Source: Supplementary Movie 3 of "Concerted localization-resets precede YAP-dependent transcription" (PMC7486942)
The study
The authors use CRISPR to tag the native YAP gene with eGFP in MCF10A, a non-transformed human breast epithelial cell line, and film where YAP is in living cells under various conditions. They also follow transcription of YAP target genes in separate reporter lines.

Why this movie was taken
It is part of the basic description of YAP in individual cells during monolayer growth, with no drug or wound. The single grey channel appears to be YAP-eGFP (the frames do not label it); brighter means more YAP. YAP is excluded from nucleoli. The purple dotted line is the nuclear outline of one cell chosen by the authors. One panel, live confocal imaging. The printed clock runs from 0 to 1470 min; with 50 frames this works out at about 30 min per frame, if evenly spaced. Scale bar 20 µm.

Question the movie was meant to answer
How is YAP distributed between nucleus and cytoplasm in a single cell of a monolayer over about a day, and does this distribution change or stay steady?

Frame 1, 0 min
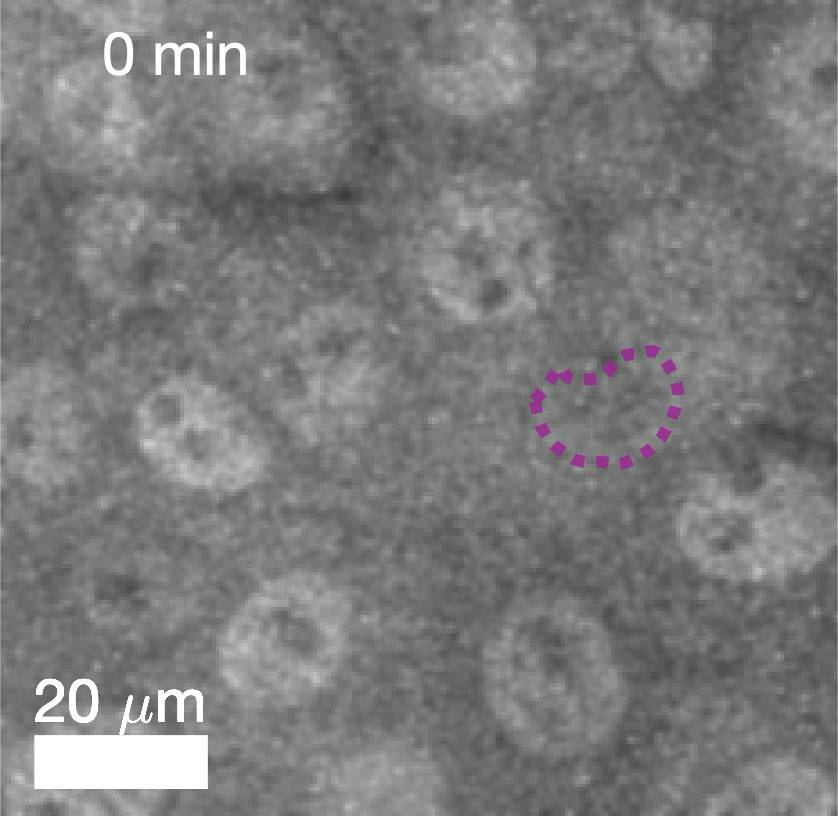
These MCF10A cells form an epithelial sheet in which YAP, tagged at its own gene, carries signals about crowding, adhesion and tension to the genome. From other work, YAP shuttles continually through nuclear pores. LATS kinases phosphorylate it, favouring 14-3-3 binding and cytoplasmic retention, while spreading and actomyosin tension favour nuclear entry, where YAP works with TEAD factors to drive growth genes. The nuclear-to-cytoplasmic ratio is therefore a balance of import, export and binding, and the movie asks whether one undisturbed cell holds that balance for a day or shifts it.

At the start the cells sit in a near-continuous layer, and neighbours under the same culture conditions differ. Several nuclei hold clearly more YAP than the surrounding cytoplasm, with dark nucleoli that YAP does not enter; others barely stand out. The chosen cell is at the low end: YAP inside its indented, outlined nucleus is about level with its cytoplasm, so the nucleus would be hard to find without the outline. Its YAP is thus spread evenly rather than absent. Probably local crowding, tension or cell-cycle stage sets these differences, although a nucleus lying partly out of the confocal plane would also look weaker.

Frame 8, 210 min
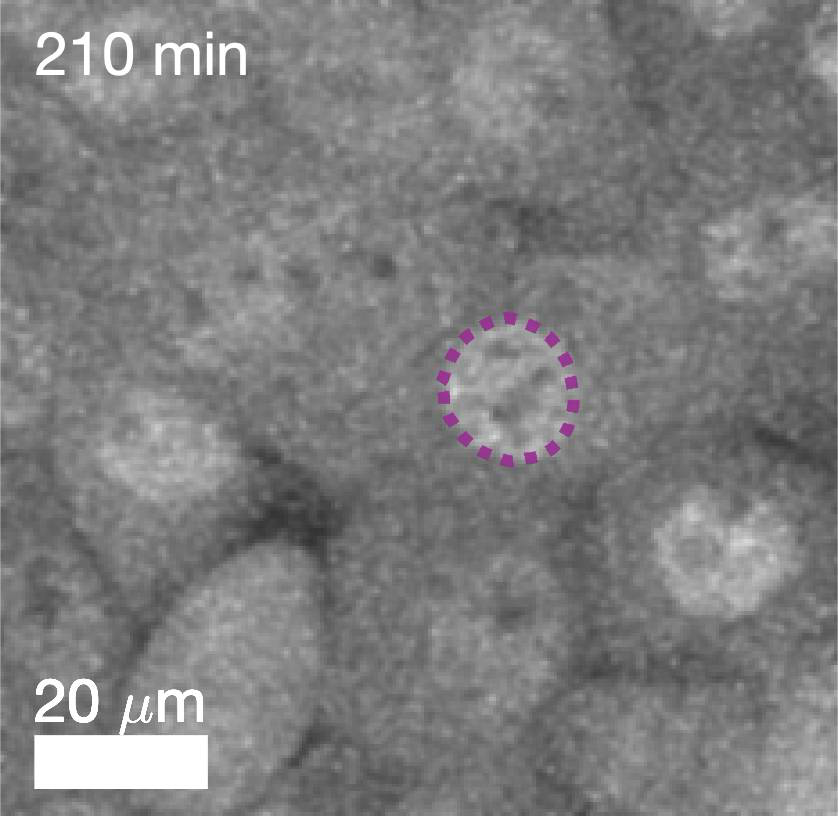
The chosen cell has shifted its YAP balance toward the nucleus, with no treatment applied. Nearly all of the gain comes in the first hour: nuclear YAP goes from level to about 1.25 times the cytoplasm by 60 min, then stays near 1.3, with darker nucleolus-like patches, through 210 min. Cytoplasmic YAP dips slightly as the nucleus fills, which fits redistribution. The nucleus is still indented at 60 min and smooths only by 90. In other epithelial monolayers, nuclear transport rises as nuclei become smoother and their envelopes probably tenser (PMC11423809), but here most YAP arrived before the visible notch had gone, so unfolding is unlikely to have started the entry. Spreading or tension could still contribute.

Neighbours do not follow together: the nucleus just above, enriched at the start, fades until mainly its nucleoli mark it, while the one to the lower right stays enriched. This argues for local control rather than a sheet-wide signal.

Two nearby cells round up, with YAP spread throughout and dark gaps beside them: one to the upper right at 30–60 min, during the chosen cell's gain, and one to the lower left at 210 min. Both are probably in mitosis with the nuclear envelope broken down. Such rounding may alter forces on neighbours, but no causal link is shown.

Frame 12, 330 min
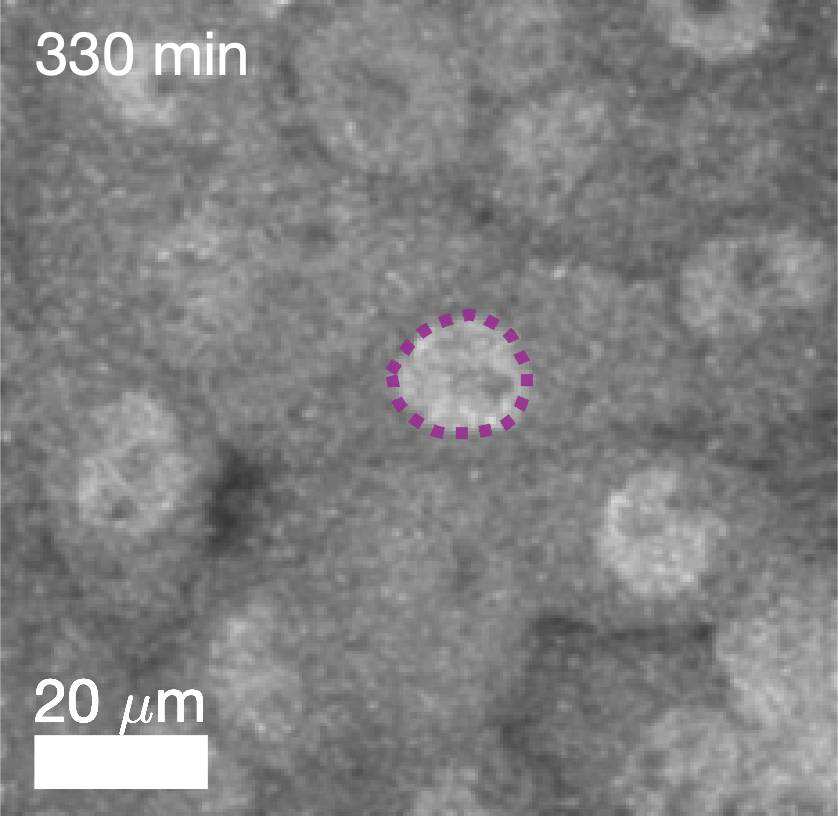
The chosen cell now holds and slightly strengthens the nuclear enrichment it gained earlier: YAP stays above the cytoplasm in every frame, from about 1.25 times at 210 min to about 1.36 times at 330. Individual YAP molecules probably keep cycling through the pores, so this plateau suggests import, retention and export have settled near a new balance. It persists while the nucleus moves about 6 µm, roughly half of it with the sheet, and becomes slightly wider than tall, so modest movement and reshaping do not disturb it.

The neighbour to the lower right keeps strong nuclear YAP despite a deep notch in its nucleus. This again shows that a smooth envelope is not required for enrichment.

The rounded cell shrinks to a smaller round body by 270 min, and a modestly YAP-enriched nucleus occupies that area by 330 min. This fits mitotic exit, with YAP re-imported after the envelope reforms, although I cannot resolve two daughters. Another cell, above the chosen one, becomes a smooth ovoid around 270 min; by 330 a modestly enriched nucleus lies there, so this is possibly a second division.

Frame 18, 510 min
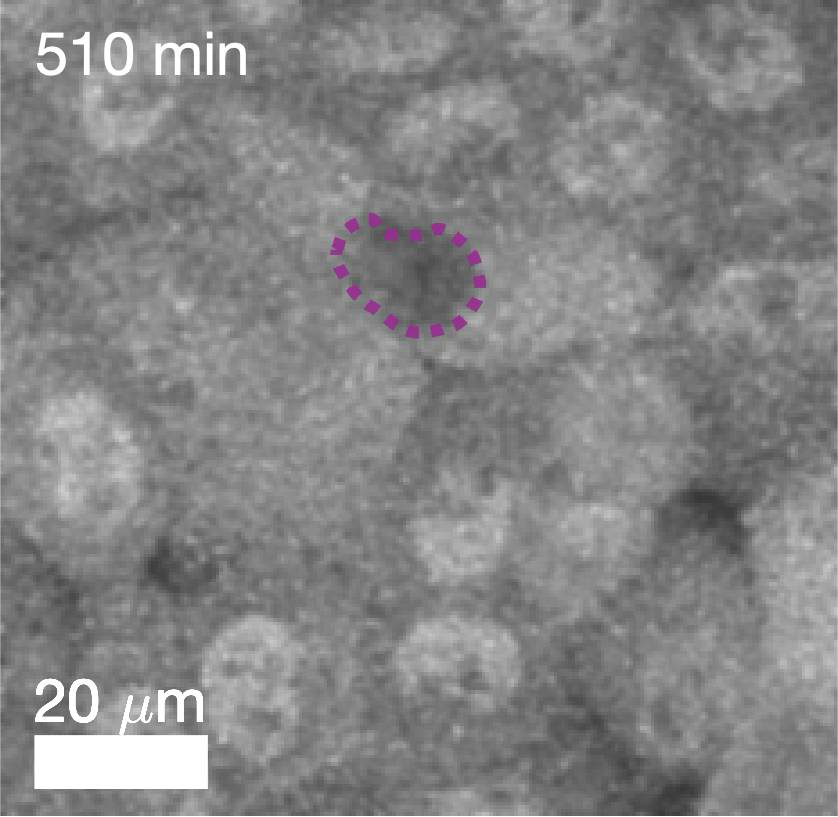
The chosen cell reverses its YAP balance: nuclear YAP drops from about 1.3 times the cytoplasm at 360 min to about level at 420, and to three quarters of it by 480–510. So the earlier plateau was temporary. The cytoplasm brightens as the nucleus dims, mostly between 390 and 450 min, which points to YAP moving out of the nucleus rather than being destroyed or drifting out of focus. The outlined nucleus persists without cell rounding, which argues against mitotic mixing. Export or cytoplasmic retention probably now dominates, perhaps through LATS; in fibroblasts, phosphorylation acts mainly by promoting export (PMC6035388). The indentation returns only at 510 min, after YAP has left, so folding did not trigger the exit.

Neighbours divide meanwhile. One just below rounds up by 360–390 min and splits by 420, and YAP-enriched nuclei appear there later. One above also rounds at 360 and is smaller at 390, probably another mitosis. The lower-right neighbour loses its nuclear contrast by 450 min, is spherical at 480 and forms two bodies by 510, fitting envelope breakdown and division. The first two roundings overlap the chosen cell's YAP loss, so changed local tension or crowding is plausible, but this is only a coincidence in time.

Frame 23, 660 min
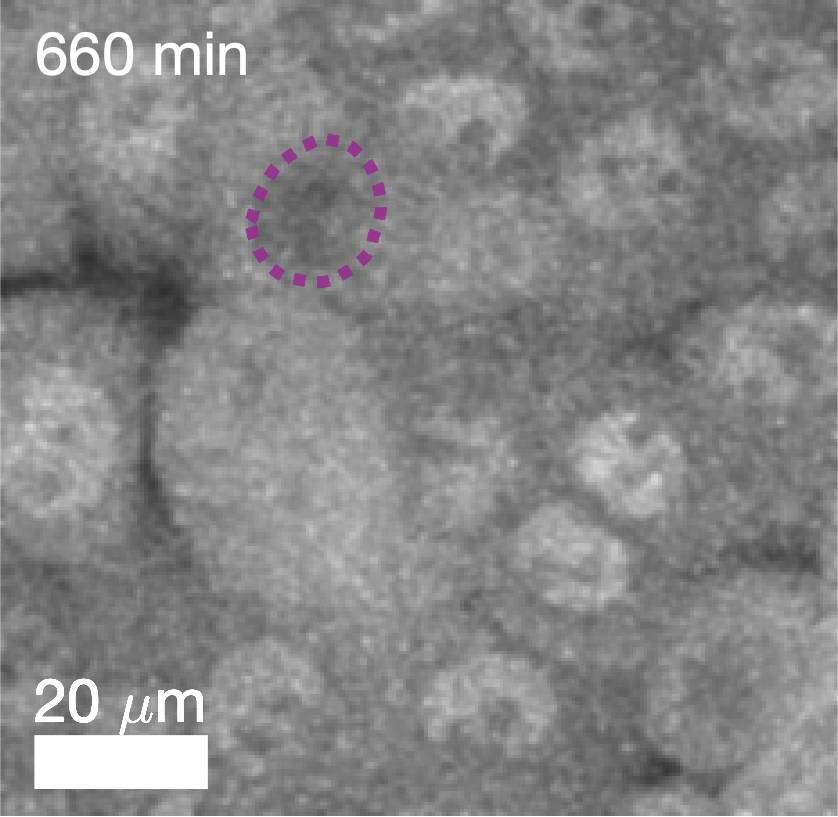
The chosen cell stays in its nucleus-depleted state throughout this interval, relaxing it only partly. Nuclear YAP remains near three quarters of the cytoplasmic level through 600 min, recovers to almost nine tenths at 630 and slips back slightly at 660, so export or cytoplasmic retention probably still dominates, but less strongly. A small shift in focus could contribute to the softer contrast. Meanwhile the nucleus travels about 13 µm through a sheet that barely drifts, and its notch changes position before smoothing into an oval by 660 min. Smoothing now coincides with low nuclear YAP, further weakening shape as a simple predictor.

The recently divided lower-right neighbour supports the mitotic reading: its two daughters show recognisable nuclei by 540 min, strong YAP enrichment by 570–600, and clearer nucleoli later, consistent with rapid re-import.

Below the chosen cell, a large cell with evenly spread YAP becomes more rounded from 630 min as a gap opens beside it. This could be mitotic entry or contraction with weakened contact; no division is visible yet.

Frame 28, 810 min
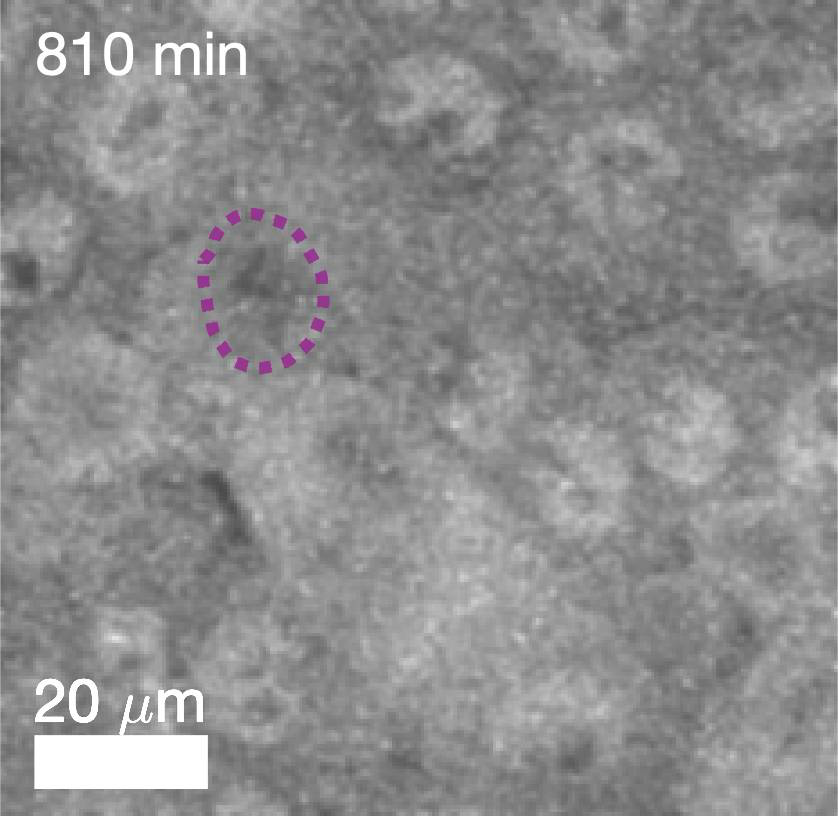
The chosen cell makes a second, shorter excursion of YAP into the nucleus and then loses it abruptly. From below the cytoplasm at 660 min, nuclear YAP becomes level to slightly higher at 690, modestly enriched at 720 and about 1.2 times the cytoplasm at 750–780, with a dark nucleolus-like patch. By 810 it is clearly below again. The cytoplasm dims as the nucleus fills and brightens again as it empties, so YAP is probably being redistributed and defocus alone is an unlikely cause. Loss within one frame interval suggests a rapid switch toward export or cytoplasmic retention; in fibroblasts, measured transport rates would allow such shifts within minutes (PMC6035388). The enriched nucleus is notched at 720 and 780 but oval at 690 and 750, so shape does not follow YAP.

The adjacent left cell loses nuclear contrast at 720, is spherical at 750, forms two bodies by 780, and its daughters flatten by 810. YAP exit again coincides with a neighbour's division, making local mechanical coupling more plausible but unproven.

A cell to the lower right does the opposite: its nucleus becomes strongly YAP-poor by 720, while the chosen nucleus is filling, and the contrast is gone at 750. The large cell below spreads again without dividing in this interval, so its earlier rounding was probably a temporary shape change.

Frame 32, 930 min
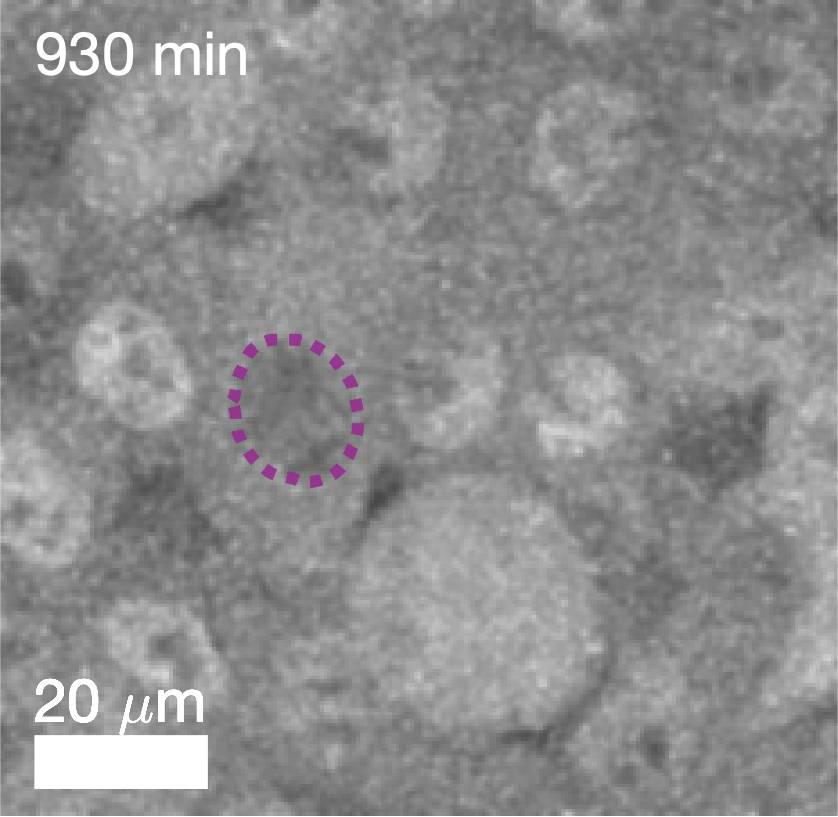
The chosen cell keeps YAP out of its nucleus throughout this interval, so the abrupt exit by 810 min was a real change of state. Nuclear YAP stays at roughly 0.8–0.9 of the cytoplasmic level in every frame, with the contrast softening at 870 and 930 min, while the nucleus travels about 14 µm, notches at 900 and becomes oval again. Depletion thus survives both shapes, and export or cytoplasmic retention probably still dominates.

The two cells from the division on its left do the opposite: their nuclei regain YAP from about 870–900 min and are strongly enriched, with dark nucleoli, by 930. A cell to the lower right, probably the one that was YAP-poor at 720, shows a clearly YAP-poor nucleus inside brighter cytoplasm at 840–900. Neighbours can therefore sit at opposite balances, and depletion is not unique to the chosen cell, which suggests cell-specific regulation.

The large cell below develops two YAP-poor patches, probably two nuclei or lobes of one, by 870–900 min, then becomes a smooth sphere with uniform YAP and gaps at its border at 930. This fits mitotic envelope breakdown, a separate event from its shape change hours earlier. The upper-left cell similarly loses nuclear contrast and becomes a smooth ovoid. Neither has divided, and this time neighbour rounding brings no new switch in the chosen cell.

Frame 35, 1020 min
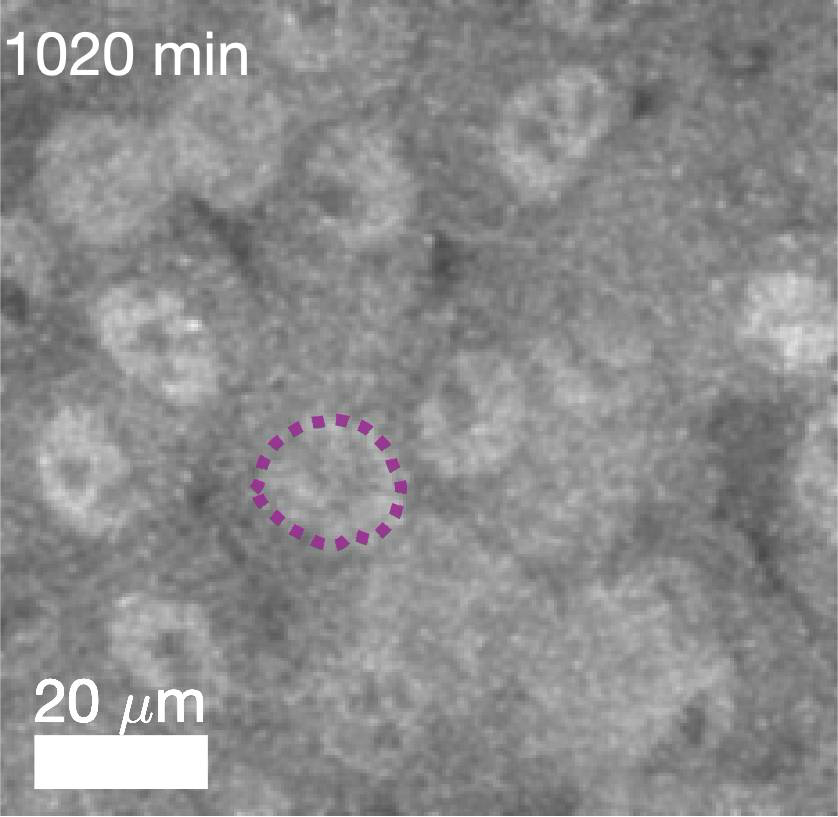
The chosen cell makes a third return of YAP to its nucleus. Nuclear YAP is still slightly below the cytoplasm at 960 min, rises to level or just above by 990, with a darker patch that is probably a nucleolus, and is modestly but clearly enriched, at about 1.15 times, by 1020. The steady rise begins from the low at 900, so this recovery takes about two hours, slower than the last exit. It probably reflects import or nuclear retention regaining ground as export or cytoplasmic retention eases; cytoplasmic YAP changes little here, so a small focus change could add to it. The nucleus moves about 9 µm and loses a brief notch before the gain, but earlier mismatches argue against shape as the driver.

Neighbours remain out of step: the two left daughters stay strongly enriched, while the farther of the two nuclei to the right fades.

The upper-left ovoid cell becomes two adjacent bodies by 1020, which supports division. The large cell below loses its sharp, round border from 960 to 990 as its gaps close, and two vague lobes occupy its place by 1020. That may be division with respreading, but separate daughters are not clear. YAP here rises as neighbours divide, whereas the two earlier exits also coincided with divisions, so division does not consistently push YAP out.

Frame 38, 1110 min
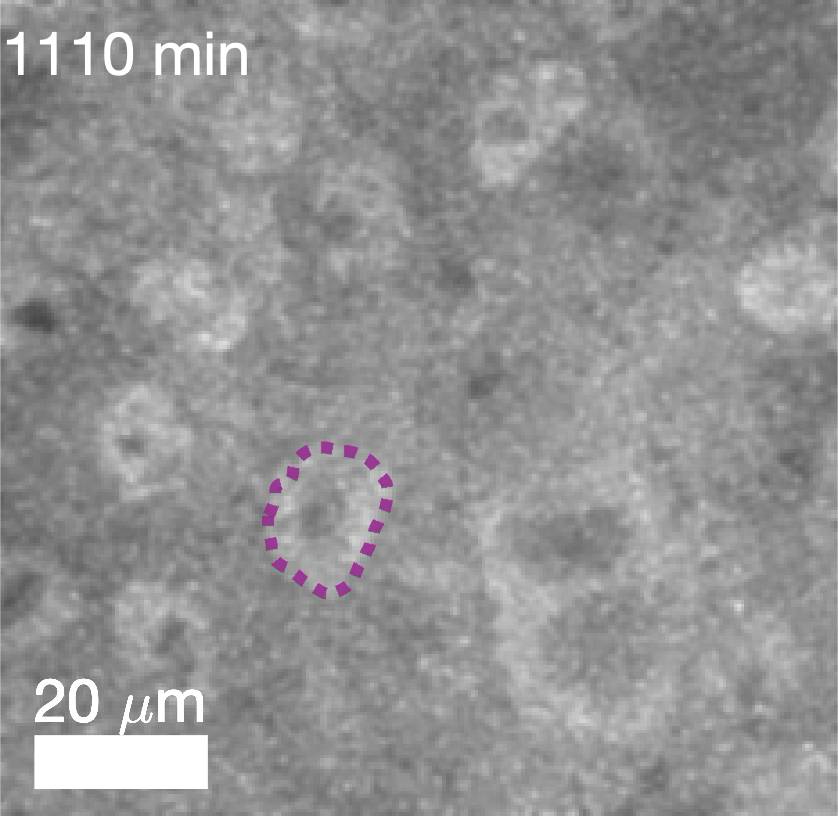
The chosen cell brings its third nuclear return of YAP to a peak and then lets it slip slightly. Nuclear YAP reaches about 1.2 times the cytoplasm at 1050 min, around a dark nucleolus-like patch, matching the enrichment at 750–780, and settles to about 1.1 by 1080–1110. Import or nuclear retention probably keeps a small advantage. The nucleus tapers, is briefly notched at 1080 and moves about 4 µm, without losing its YAP.

Its neighbours diverge again. The adjacent right nucleus loses its enrichment by 1080, while the two left daughters stay enriched but fade somewhat; softer contrast across the layer by 1110 could reflect focus.

The large cell to the lower right develops YAP-poor regions inside brighter cytoplasm, two of them by 1110, which are probably nuclei. They share one continuous bright cytoplasm with no visible boundary between them, and the large cell already had two such patches before it rounded. It may therefore be one binucleate cell, or one whose cytokinesis failed, rather than two daughters; giant cells with several nuclei do occur in another film of this line. Either way, if this is the cell that rounded, YAP re-enrichment is not automatic soon after mitosis. Another cell, at the upper right, is a smooth ovoid beside a gap at 1050 only, possibly rounding for mitosis.

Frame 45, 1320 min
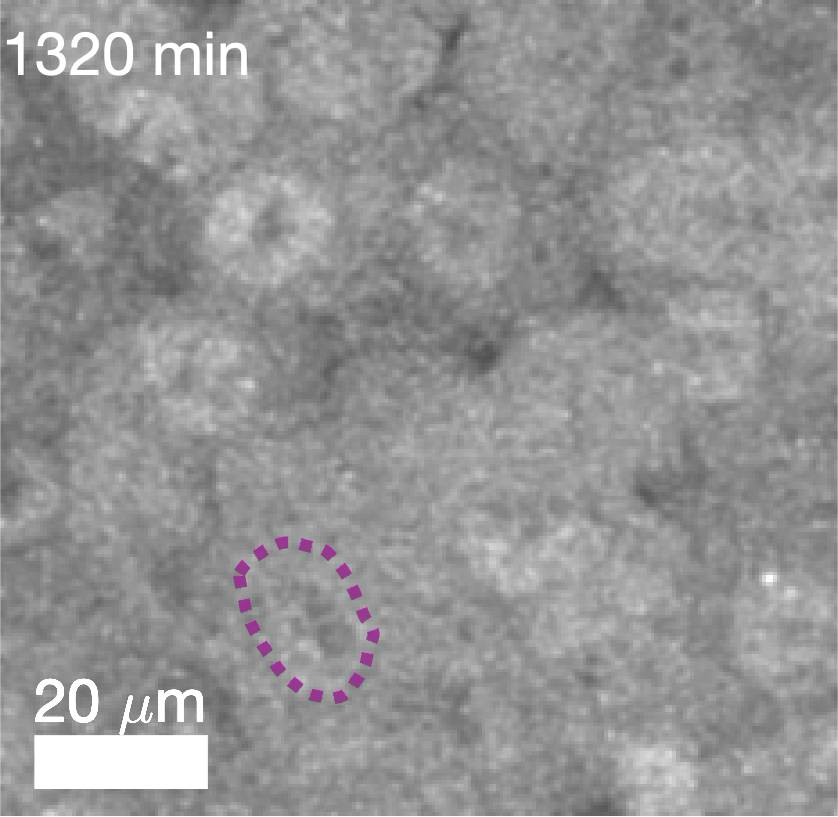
The chosen cell gradually gives up its third nuclear enrichment. A slight YAP excess of about 10% lingers to 1200 min, is gone by 1230–1260, and gives way to a faintly YAP-poor nucleus at 1290; by 1320 it is level again. Import and export are probably near balance, with a small shift toward export or cytoplasmic retention, unlike the abrupt exit by 810 min. The contrast is small, so focus could contribute. The nucleus rounds, then elongates while moving about 12 µm; this time no clear neighbour division accompanies the loss.

The upper of the two left daughters stays strongly enriched around its nucleoli. The lower, still strongly enriched at 1170, fades almost to level by 1230–1260 and partly recovers by 1290–1320, so even sisters diverge and a second cell's YAP falls and returns within about two hours. To the upper right, a nucleus becomes distinctly YAP-poor from 1200 to 1290, more so than the chosen one.

In the large lower-right cell, the YAP-poor regions fill in by 1170–1200, and a modestly brighter, probably nuclear, patch lies there by 1320. If these are the same nuclei, their YAP return was delayed rather than absent.

